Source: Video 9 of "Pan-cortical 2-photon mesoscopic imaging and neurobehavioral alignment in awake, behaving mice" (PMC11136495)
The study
The authors develop headposts, curved cranial windows and analysis methods for 2-photon mesoscope imaging across mouse neocortex. Awake, head-fixed mice can walk on a wheel while cameras record their behaviour.

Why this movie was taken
To compare fluorescence with movement in a "side mount" mouse (dorsal and lateral cortex, right hemisphere). Excitatory neurons express the calcium sensor GCaMP6s. Top left: about 5 x 5 mm field; bottom left: about 1 x 1 mm inset (dashed box), with neurons 1-3 and a blood vessel (bv) circled. Right, top down: raster of first principal component (PC1) loading, one cortical area per row (blue low, green medium, yellow high); white/gray/black rows for hidden Markov model states (0/1/2); colour rows for walk speed, left and right whisker-pad motion and pupil diameter; the same behaviours as traces (walk red, whisk blue, pupil gray); then mean pixel intensity in each circle over about 450 imaging frames. Red horizontal lines late in the raster are a rendering artifact. The excerpt is labelled 147 s, played about 10x real time.

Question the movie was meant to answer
How does fluorescence in individual neurons, and in a blood vessel used as a control, vary with the mouse's behaviour, and could brain movement account for it?

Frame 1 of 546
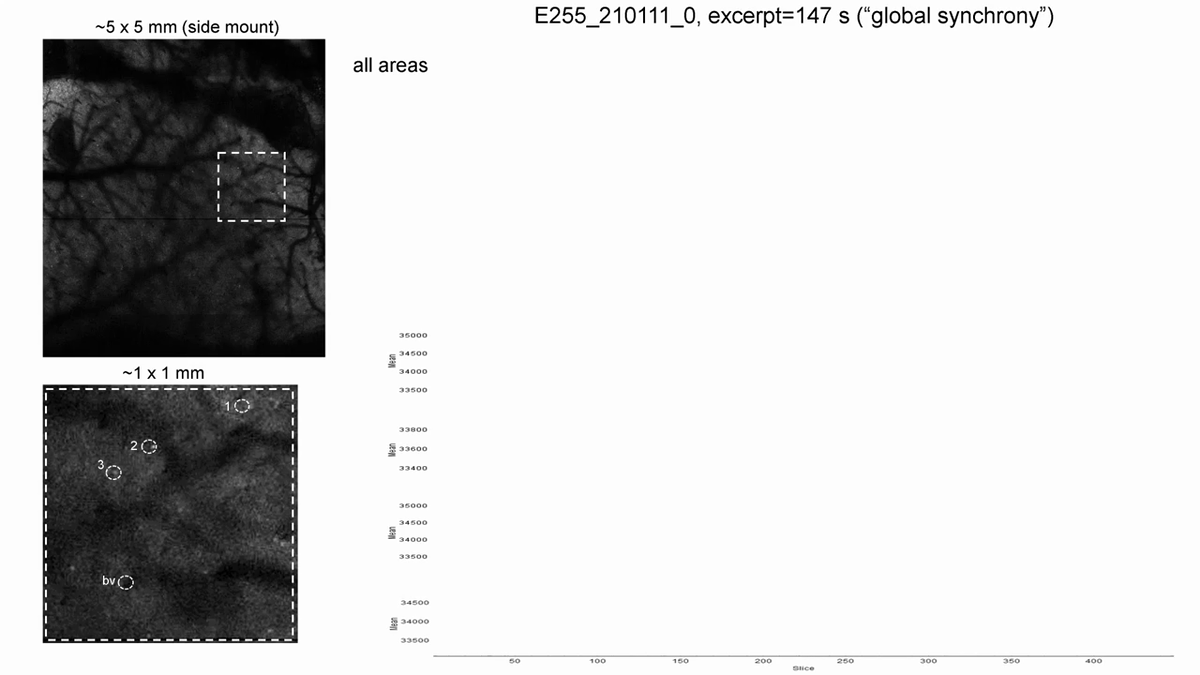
Excitatory neurons across the dorsal and lateral cortex of an awake mouse's right hemisphere report their own firing here: spikes open voltage-gated calcium channels, calcium binds GCaMP6s, and the soma brightens. From other work, GCaMP6s rises over roughly a hundred milliseconds or more and decays over about a second, so bursts register as smoothed transients. Walking and whisking usually come with arousal, when noradrenergic and cholinergic inputs, along with thalamic and motor-related signals, shift the activity of many cortical areas together; pupil diameter tracks that arousal. The "global synchrony" title suggests this excerpt was chosen for such shared activity.

Branching surface vessels stand out as dark shadows because blood carries no GCaMP and absorbs light. The circled vessel is therefore a useful control: brain movement or changes in blood volume could alter its brightness, whereas neuronal calcium should not, apart from contamination by surrounding neuropil.

At this moment the tissue is dim, with a faint, grainy neuropil glow and only a few small bright spots in the inset, and neurons 1–3 barely exceed their surroundings. That fits low activity, but one frame cannot establish a baseline. No behavioural or fluorescence trace is drawn yet, so the mouse's state is unknown.

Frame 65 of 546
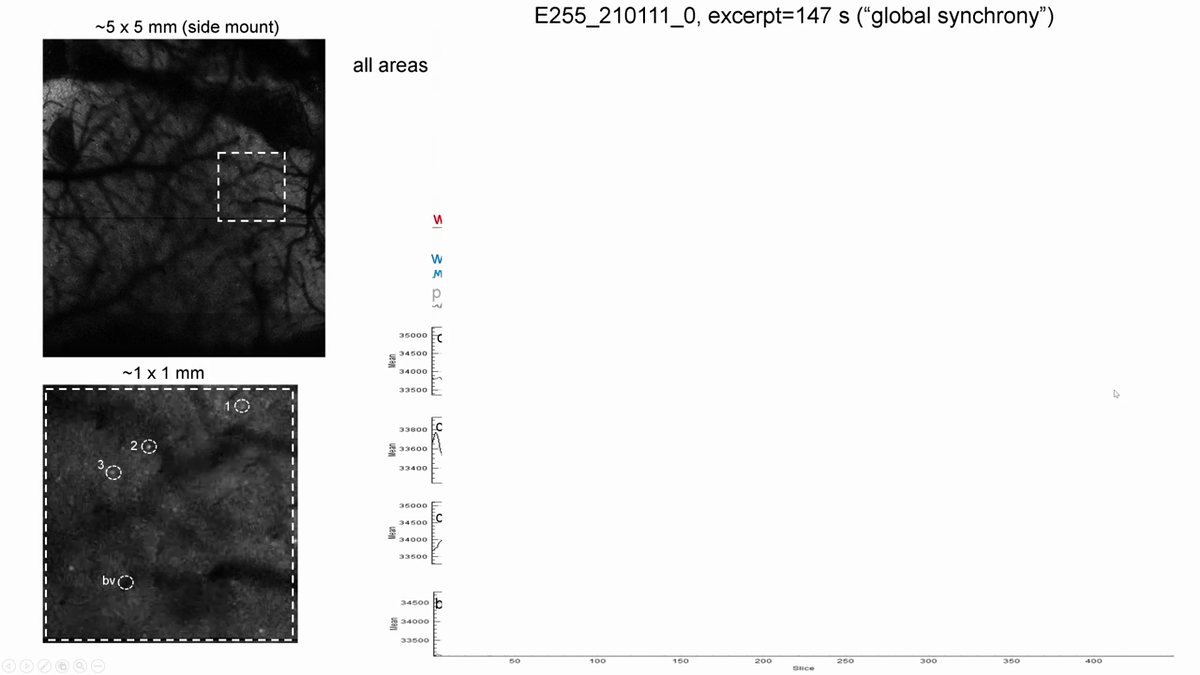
The circled neurons appear to begin by firing independently rather than together, although only about the first 2 s of the mouse's time are drawn. Neuron 2's calcium signal rises to a small peak and falls again, while neuron 3's climbs by a similar amount and neuron 1's stays nearly flat. Neuron 2's rise and decay fits a brief spike burst followed by calcium clearance and GCaMP6s unbinding, although it amounts to only a couple of hundred intensity units on an expanded scale, so noise could contribute.

The walking trace is flat and the whisker trace only flickers, suggesting a mouse that is still, with local inputs probably driving these cells instead of a shared arousal signal. A uniform shift in brightness would not readily make neurons 2 and 3 diverge. The brain's stability cannot be judged yet, because the tissue image has been held still until now and only a couple of live images have played. The vessel's own trace is too short to serve as a control, and the area-wide raster shows nothing readable, so cortical synchrony remains untested.

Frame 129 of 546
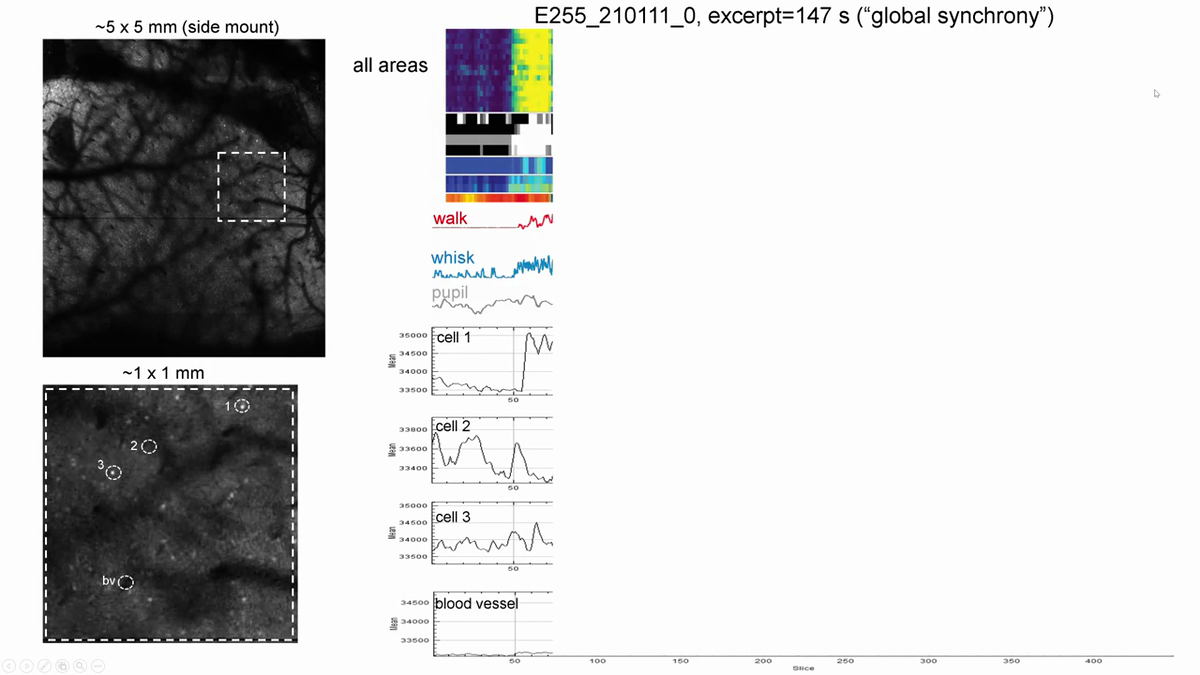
The mouse has gone from stillness into active movement, and the cortex has switched state with it. Pupil diameter climbs for a few seconds beforehand, consistent with rising arousal. Around imaging frame 50, whisking becomes sustained, walking follows about a second or so later, and the hidden Markov state changes. PC1 loading jumps in nearly every area roughly half a second after whisking starts. The tissue's own glow also rises by about a fifth across the field, more in some regions than others, so the shift is widespread and already visible in the raw fluorescence. Neuromodulatory, thalamic and motor-related inputs probably drive it together; in other work, cholinergic and noradrenergic axons in cortex rise with whisking and before walking (PMC10238096).

Individual neurons nevertheless respond differently. Neuron 1 stays low until about walk onset, then rises by some 1,600 units in about 1.6 s and stays high with ripples, suggesting repeated bursts. Neuron 3 gives modest transients. Neuron 2, active during stillness, peaks briefly near the transition, then falls while movement continues.

The vessel is not perfectly flat: it steps up by about 100 units or less with whisking, as it would if glow from surrounding neuropil leaked into it. The tissue shifts sideways by less than about 1 µm. Sideways movement therefore poorly explains neuron 1's rise or the cells' opposing changes, though axial movement is harder to exclude.

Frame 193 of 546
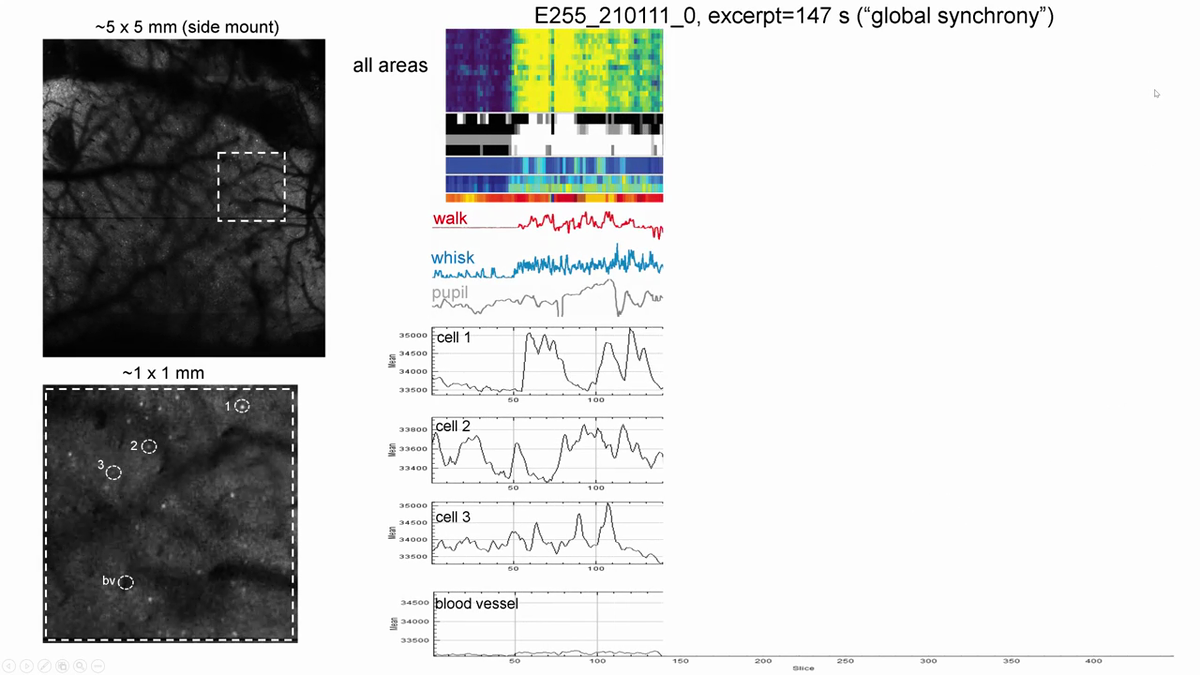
Movement keeps the cortex in its active state, but each neuron follows its own program within it. PC1 loading stays high in most areas, then becomes patchier as walking weakens and the wheel rolls slightly backward while whisking continues, so the shared signal does not depend on walking alone. One brief drop in loading shared by many areas is probably not neuronal. At that point the whole image, from bright tissue to the dark vessels, loses nearly the same amount of brightness for about 1 s without shifting sideways, as a fall in stray light or detector offset would produce. The pupil trace drops out at about the same time.

Neuron 1 returns to near baseline over about 7 s although the mouse is still walking on and off, then fires two more large bursts. That fall outlasts typical GCaMP6s decay, suggesting spiking tapered off. Locomotion alone therefore does not set its output; local or sensory inputs may gate it. Neuron 3 peaks with the first of these two bursts, then falls below its earlier level.

Neuron 2 climbs and stays raised for much of this movement, so its earlier dip did not mean that movement simply suppresses it. The pupil dilates overall before constricting abruptly. The vessel varies by only about 100 units and dips with the whole-image dimming, so it registers shared optical changes; the neurons' large, differently timed transients do not follow it.

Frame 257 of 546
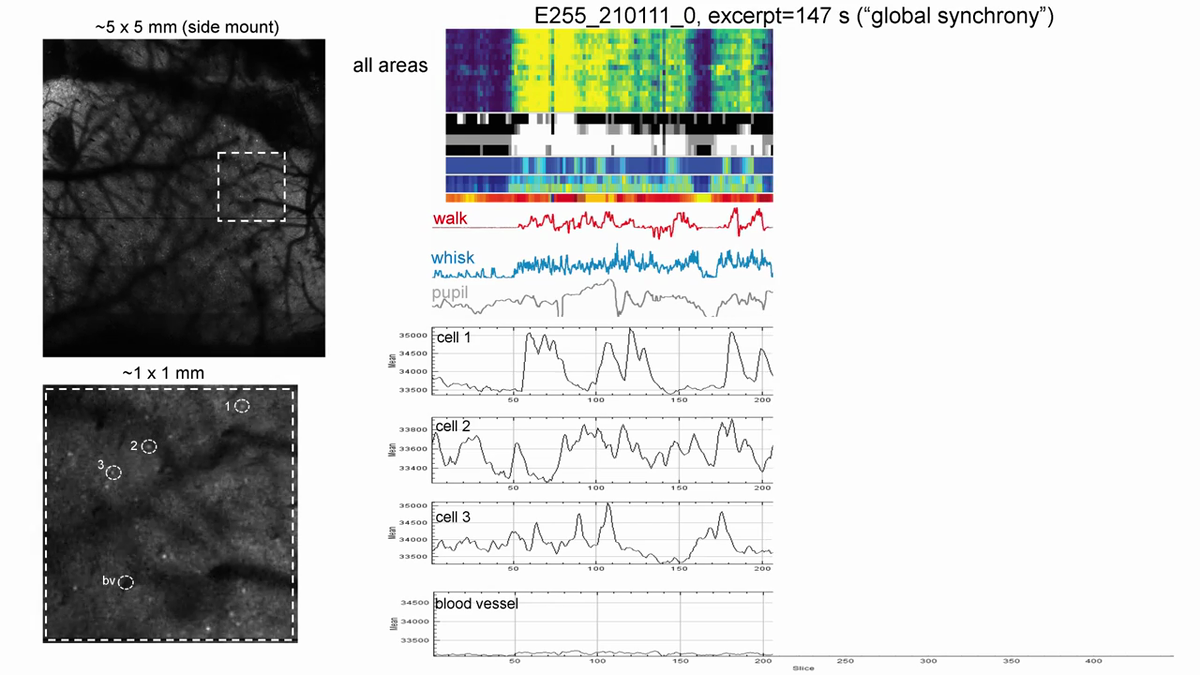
The cortex briefly drops back into its quiet state and then re-enters the active one, repeating the earlier transition in both directions. While the mouse hardly walks, and at times rolls the wheel backward, whisking continues and PC1 loading remains mostly moderate. After one more walking bout, walking and then whisking stop within about a second of each other, the pupil constricts, and loading falls in nearly every area for about 4 s, with a Markov-state change. It recovers shortly after whisking resumes and just before walking does. The shared signal thus follows whisking more closely than walking.

Neuron 1 stays near baseline through one walking bout, then bursts with each of the next two. Walking alone is therefore insufficient to drive it; context or sensory input probably gates it. Neuron 3 begins climbing before the pause, peaks just before neuron 1, and falls as walking continues. Neuron 2 fluctuates, then peaks around movement's return.

Before the pause, the whole image dims again for about 3 s around the backward rolling. Vessel and surrounding tissue lose similar brightness, without a sideways shift, so part of the low point in neurons 1 and 3 there is background loss. Later the vessel varies by less than about 100 units while neuron 1 rises by some 1,600, which argues against a shared image change as the cause of its bursts.

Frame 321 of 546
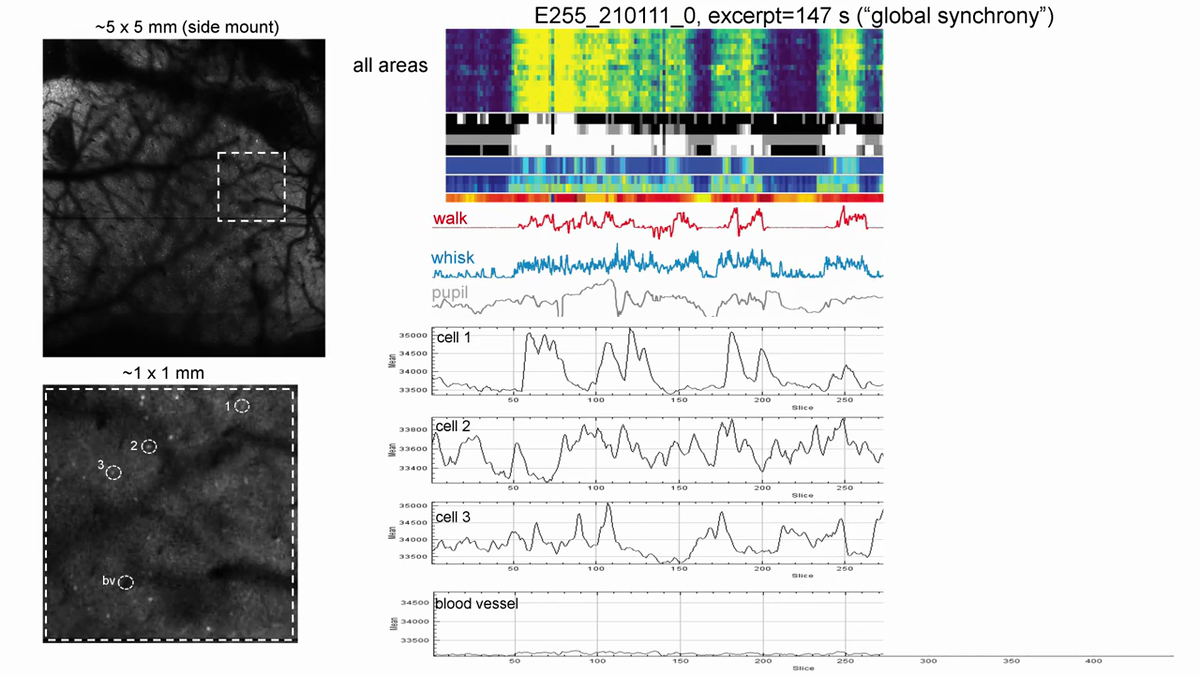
The cortex completes another quiet-to-active cycle, and this one separates the shared signal from pupil-linked arousal. As walking ends and whisking subsides, PC1 loading falls in nearly every area and stays low for about 11 s; the pupil constricts about two seconds later. Loading recovers within about half a second of sustained whisking and more than a second before walking, again pointing to inputs that precede locomotion. When walking stops and whisking fades, however, loading drops while the pupil stays dilated. The pupil may be a slow readout of neuromodulatory tone.

Neuron 1 remains near baseline during quiet and responds to renewed movement with only about 40% of its first amplitude, probably fewer spikes. Neuron 2 fluctuates through quiet and peaks both before and during walking. Neuron 3 is active in quiet, peaks as walking restarts, falls sharply within about a second, and climbs steeply again as that bout ends, so its firing does not follow the shared signal.

The peaks of neurons 2 and 3 at walking onset coincide with a brief brightening of the surrounding tissue and a small rise in the vessel. Some of each may be shared neuropil activity or a focus change. Neuron 3's fall while the bout continues, and its climb at the end, are not matched by the vessel.

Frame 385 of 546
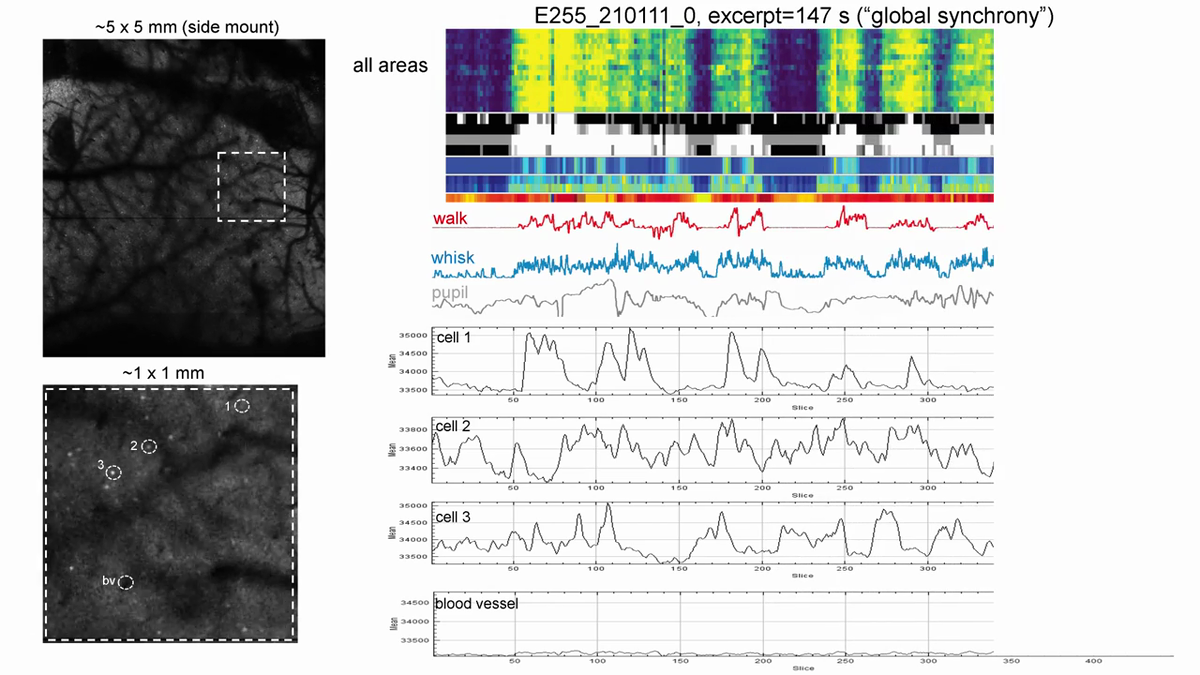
The cortex again enters its active state before walking begins, now twice within about 20 s. PC1 loading rises across nearly all areas as whisking restarts, and walking follows. Between the two bouts, whisking lapses for only a few seconds and loading falls almost everywhere, so the shared drive is probably withdrawn quickly. The pupil starts to fluctuate rapidly and shows no sustained constriction in that lapse, which again makes it a poor moment-to-moment match to the shared signal.

Neuron 1 fires one transient partway through the first bout, somewhat over half its early size, and stays near baseline in the second. Its recruitment by movement is weakening, though not steadily, perhaps through adaptation or a changed sensory context. Neuron 2 is raised through the first bout, dips around the lapse, recovers only partly and then sinks almost to its quiet level while the second bout continues, so it follows the active state only loosely. Neuron 3 is high around both pauses and falls once movement is under way, as it did at the earlier brief pause, suggesting a preference for transitions. The vessel varies by less than about 100 units, so a shared image change still does not explain these opposing patterns.

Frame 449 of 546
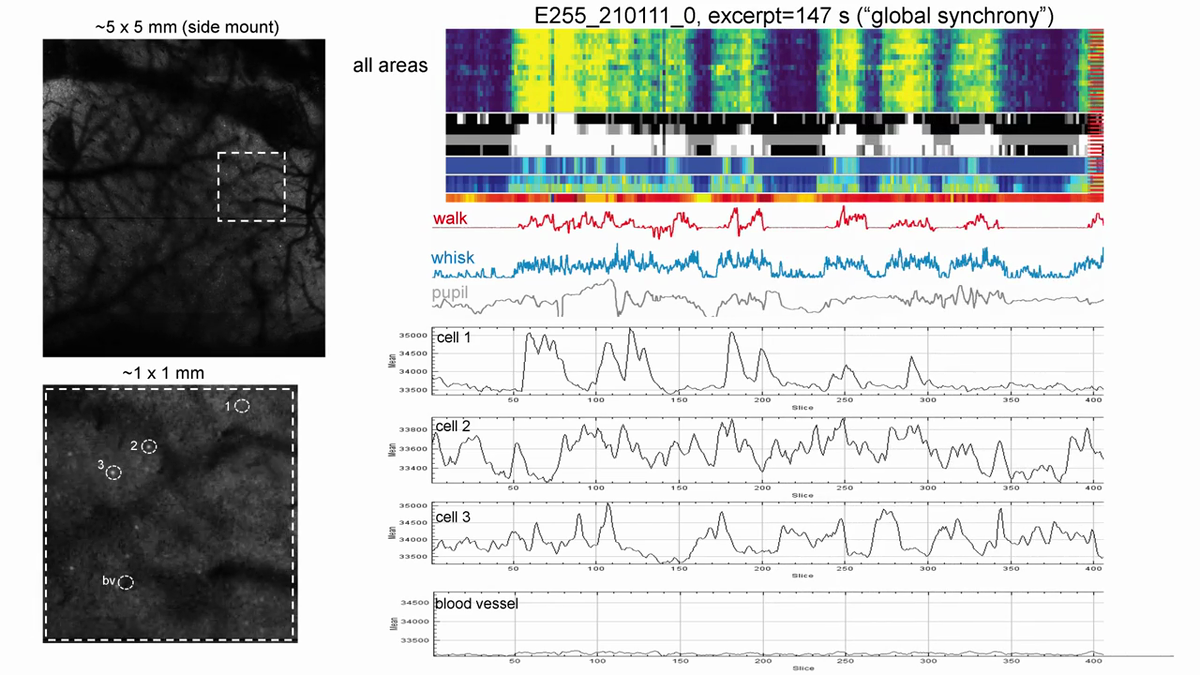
The cortex settles into another long quiet state, then begins to re-enter the active one. As walking ends, PC1 loading falls across nearly all areas and stays mostly low for about 15 s. Weak, intermittent whisking early in this period does not restore it, so the shared signal probably needs stronger or sustained motor and arousal-related drive. The pupil loses its rapid fluctuations but does not clearly constrict. Whisking then builds, loading starts to rise, and walking follows; the red lines obscure the latest raster.

Neuron 1 stays near baseline through the quiet and shows no clear response to renewed movement yet, consistent with its weakening recruitment. Neuron 2 spends much of the pause low and climbs as whisking returns, a closer match to active state than it showed in earlier pauses. Neuron 3 fires a sharp transient as walking ends, supporting a preference for transitions, but its smaller transients during quiet make this incomplete. The vessel remains nearly flat as behaviour changes, again making brain movement an unlikely cause of the large neuronal signals.

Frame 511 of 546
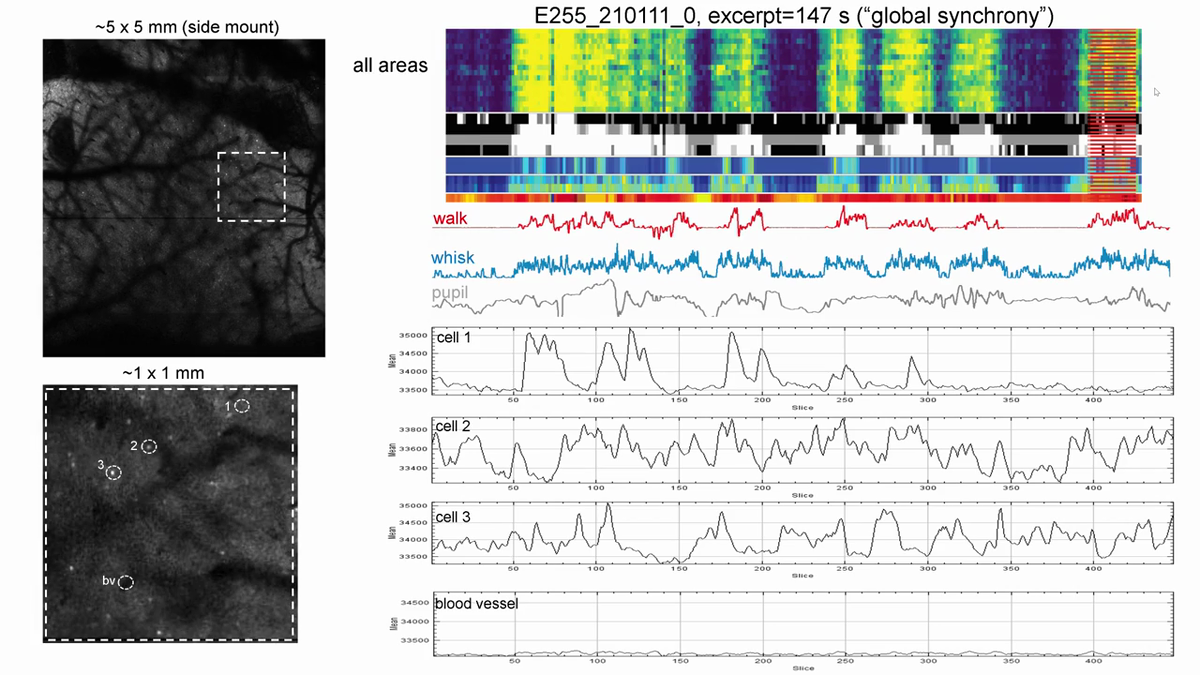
The cortex completes its return to the active state, but this time neuron 1 is not recruited. The mouse walks for roughly 10 s, about as vigorously as in earlier bouts, then slows while whisking continues; the pupil dilates late in the bout and constricts as walking wanes. The red lines hide detailed PC1 timing, but the tissue glow itself rises by some 15% across the field, as in earlier returns to movement.

Neuron 1 stays near baseline throughout, so weaker locomotion cannot explain its silence, and other cells in the same patch still brighten, so neither can a failure of the whole population. The tissue texture around neuron 1 matches the early quiet period almost as closely as that period matches itself, which makes a slow focal shift unlikely. Adaptation or a changed sensory or internal context remains more likely. Neuron 2 sinks to near its quiet level in the middle of the walk, then climbs through repeated peaks as walking and whisking go on, so its link to the active state is loose. Neuron 3 fluctuates during walking and climbs near the end, again compatible with, but not proof of, transition tuning.

The vessel completes the record with only small changes, arguing against a shared image change as the source of large, cell-specific transients. A dark vessel is less sensitive to motion than a bright soma, though, so it is a weaker control for small signals.

